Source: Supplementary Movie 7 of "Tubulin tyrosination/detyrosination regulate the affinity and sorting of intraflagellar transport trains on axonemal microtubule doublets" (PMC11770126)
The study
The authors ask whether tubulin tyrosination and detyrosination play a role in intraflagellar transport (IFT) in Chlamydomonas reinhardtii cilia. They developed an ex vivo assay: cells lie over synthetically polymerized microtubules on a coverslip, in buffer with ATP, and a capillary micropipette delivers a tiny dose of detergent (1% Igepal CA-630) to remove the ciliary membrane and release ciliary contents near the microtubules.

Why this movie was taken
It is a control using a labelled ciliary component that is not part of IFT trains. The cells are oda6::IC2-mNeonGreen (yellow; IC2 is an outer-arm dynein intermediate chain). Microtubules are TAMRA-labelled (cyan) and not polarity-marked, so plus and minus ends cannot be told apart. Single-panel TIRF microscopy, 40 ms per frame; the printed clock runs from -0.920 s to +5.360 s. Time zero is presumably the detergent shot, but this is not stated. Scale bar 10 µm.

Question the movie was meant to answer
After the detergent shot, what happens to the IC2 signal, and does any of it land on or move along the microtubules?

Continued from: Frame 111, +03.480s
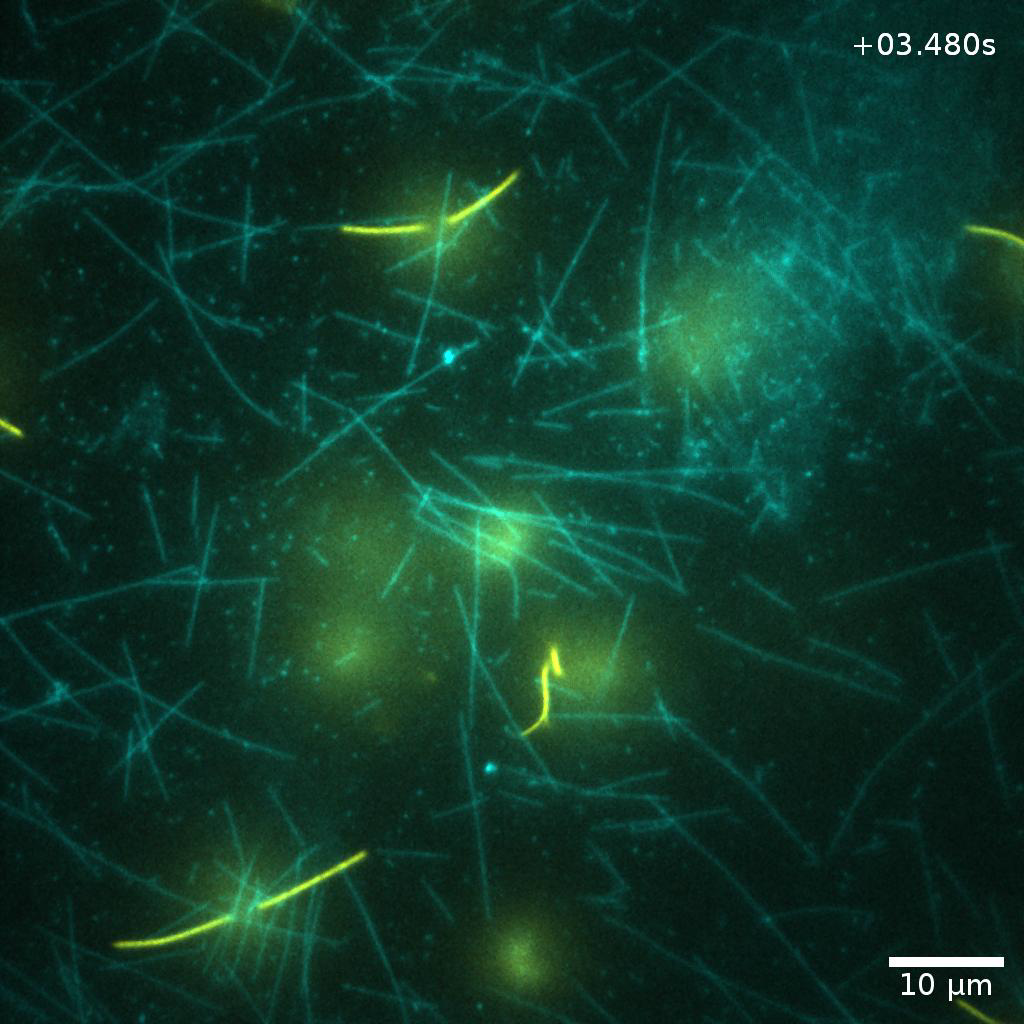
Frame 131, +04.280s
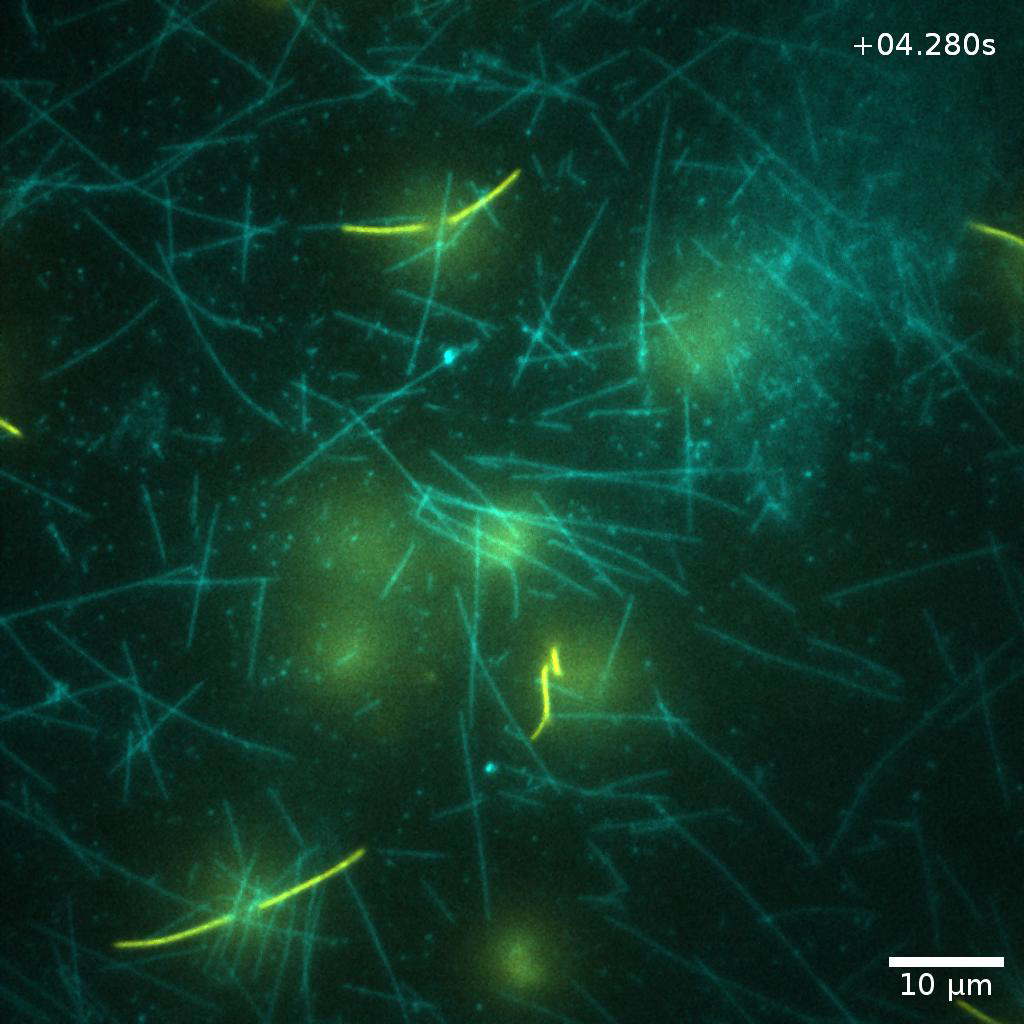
The cells near the shot are now almost motionless: their bodies hold position, and the short IC2-labelled piece beside the vertical cilium keeps its place and angle. The vertical cilium's shaft is also fixed, but its thin distal branch gradually swings about 1 µm toward the shaft's line and straightens slightly. A slow, one-way change like this looks more like passive elastic relaxation, or dyneins losing tension, than beating. The branch still carries just over half the shaft's signal beside a small spur, so the axoneme is probably still split, with its second bundle out of view.

Activity continues farther away. The lower-left pair's free tip still flexes and returns, and a cilium at the upper edge keeps flicking into and out of view, as it has since before the shot, so it probably belongs to a cell that is still beating. The quiet therefore seems local, consistent with a confined detergent dose, though settling or adhesion could also explain it.

The shaft has dimmed since it came to rest, but by no more than the distant, undisturbed cilia, so photobleaching accounts for the loss and the outer arms appear to stay docked. The new haze beside the left-hand body levels off. I see no IC2 landing on or moving along nearby microtubules.

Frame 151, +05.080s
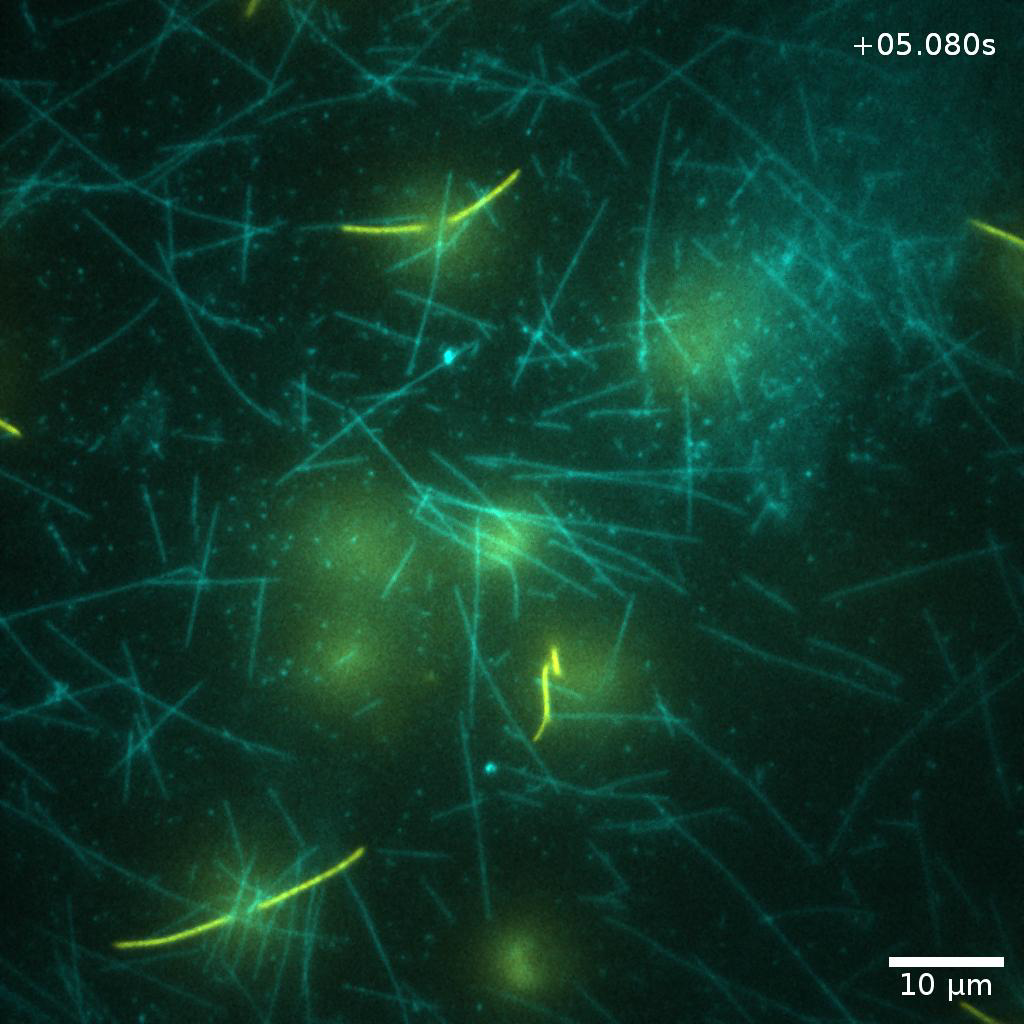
The cells near the shot have reached a mechanical standstill. The vertical cilium and the short IC2-labelled piece beside it keep their shapes and positions for 0.8 s, and the thin distal branch has nearly stopped its slow swing. That fits relaxation to a resting shape, with the dyneins no longer producing visible bending. The label alone cannot say whether they lack ATP or coordination, but the split tip suggests that the axoneme itself is no longer intact.

The distant lower-left pair is still active: one free tip bends sharply at +4.360 to +4.400 s, is back in line by +4.440 s, and curves the other way by +5.040 s, so the quiet remains local. The cilium at the upper edge also continues to flick in and out.

Five seconds after zero, IC2 remains in the cilia and cell-associated haze, and I see none landing on or moving along microtubules. This is what stably docked arms would do. The negative is strong only where the membrane was actually removed: the frayed cilium probably qualifies, while the distant cilia probably do not.

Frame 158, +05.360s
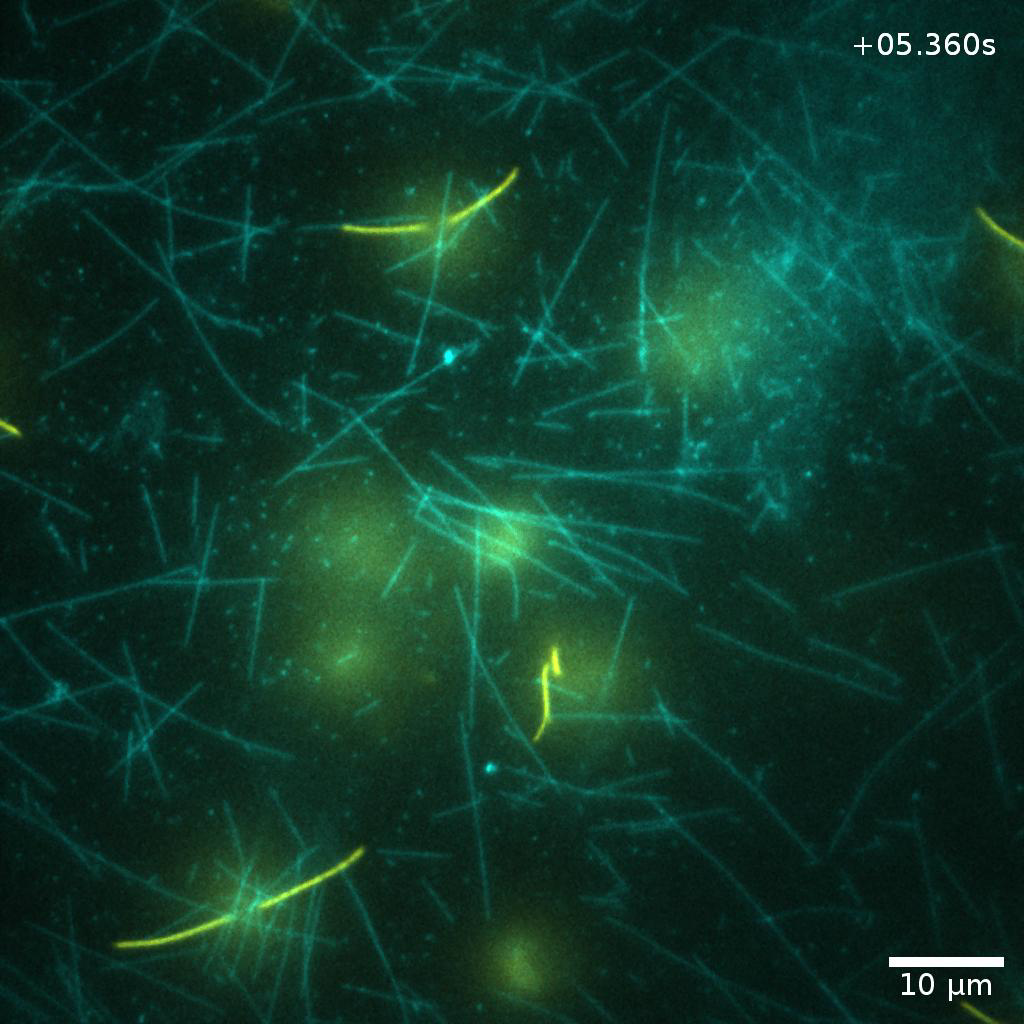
The cells near the shot remain at a standstill: the vertical cilium and the short IC2-labelled piece beside it keep their shapes and positions, with no visible return of dynein-driven bending. Cells farther away still move. At the right edge, a nearly straight cilium acquires a curve by +5.240 s, its tip moving about 1 µm, and stays bent to the end. The lower-left pair's free tip dips at +5.240 s and returns by +5.280 s. The upper-edge cilium is sharp at +5.200 s and faint again at the end, as in its earlier flicks. Dynein activity in loosely attached cilia is likely, though flow could contribute.

Throughout the movie, I saw no discrete IC2 land on or travel along microtubules. The vertical cilium's shaft ends about a third dimmer than when it settled, within the range of distant cilia, so it lost label no faster than photobleaching. That is expected of arms docked to doublets rather than carried by IFT trains. Cilia that vanished cannot be scored for retention, and demembranation is supported only by the frayed tip, not shown independently. Brief or dim binding, especially beneath the cell haze, could also escape detection.

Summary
IC2-mNeonGreen marks outer-arm dyneins, which dock on axonemal doublets and bend the cilium. IFT trains are unlabelled. At -0.920 s, cells hold evenly labelled cilia against the microtubule-coated glass, while one central cell probably swims cilia-first just above it. The authors' shot marker is on from -0.520 s until just before time zero.

From about +0.16 to +0.52 s, nearby cilia detach, sweep once and fold. Detergent could weaken membrane adhesion, but living cells pulling free or pipette flow are alternatives. The swimming cell loses its visible beat and drifts away. The left-hand cluster loosens after +1.00 s, and its long cilium curls and disappears by +1.52 s, probably leaving the evanescent field. The vertical cilium kinks from about +1.00 s and forks by about +1.30 s. Each branch carries about half the shaft's IC2, so the axoneme has probably frayed into two doublet bundles. One branch then leaves view except for a spur; the other relaxes slowly and barely moves by +5.08 s. Distant pairs remain attached, and some free tips flex to the end. The response is therefore local. Fraying suggests that the membrane opened there, but no marker shows it directly.

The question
I saw no discrete IC2 land on or move along the microtubules. IC2 stays in the visible ciliary shafts, as expected of docked arms: the vertical shaft dims by about a third after it settles, within the range of the distant cilia, so bleaching explains it. The frames at +0.520, +1.920, +4.280 and +5.360 s show this when compared with -0.920 s; the signal over microtubules is broad, cell-associated haze. In the authors' IFT46 movie of the same assay, by contrast, discrete puncta remain among the microtubules within about half a second of time zero.

The movie answers the question partly. For the visible shafts, retention is clear. The vanished cilia cannot be scored, and dim or brief binding could be missed, especially in the haze. The absence of transfer supports a train-specific result where the membrane opened, which the frayed cilium makes likely; a membrane marker would settle it.

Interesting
1. Nearby cilia change from sweeping to holding bent shapes, while distant tips still flex. ATP loss, calcium-triggered arrest or uncoordinated dynein could explain this. I am confident of the local arrest, not its cause. Repeating the shot with buffer alone, varied ATP or calcium, and a membrane dye would help.

2. The vertical cilium's tip forks, and at +2.20 s its two branches together match the shaft's signal. Two overlapping cilia should each be as bright as a cilium, so fraying into two bundles is more likely; confidence is fairly high. In sea-urchin sperm, mild protease digestion splits axonemes into thick and thin bundles (PMC10310797); here detergent and ATP would have to suffice. Labelled axonemal tubulin, or electron microscopy after fixation, could confirm it.

3. A broad second haze builds up beside the left-hand cell body from about +2.5 s, drifts about 4 µm as it brightens, and is steady by about +4.7 s. A cell body moving in is most likely; a released soluble IC2 pool is possible. I am confident of the haze, not its source. Imaging chlorophyll and a cell-membrane marker alongside IC2 would distinguish them.

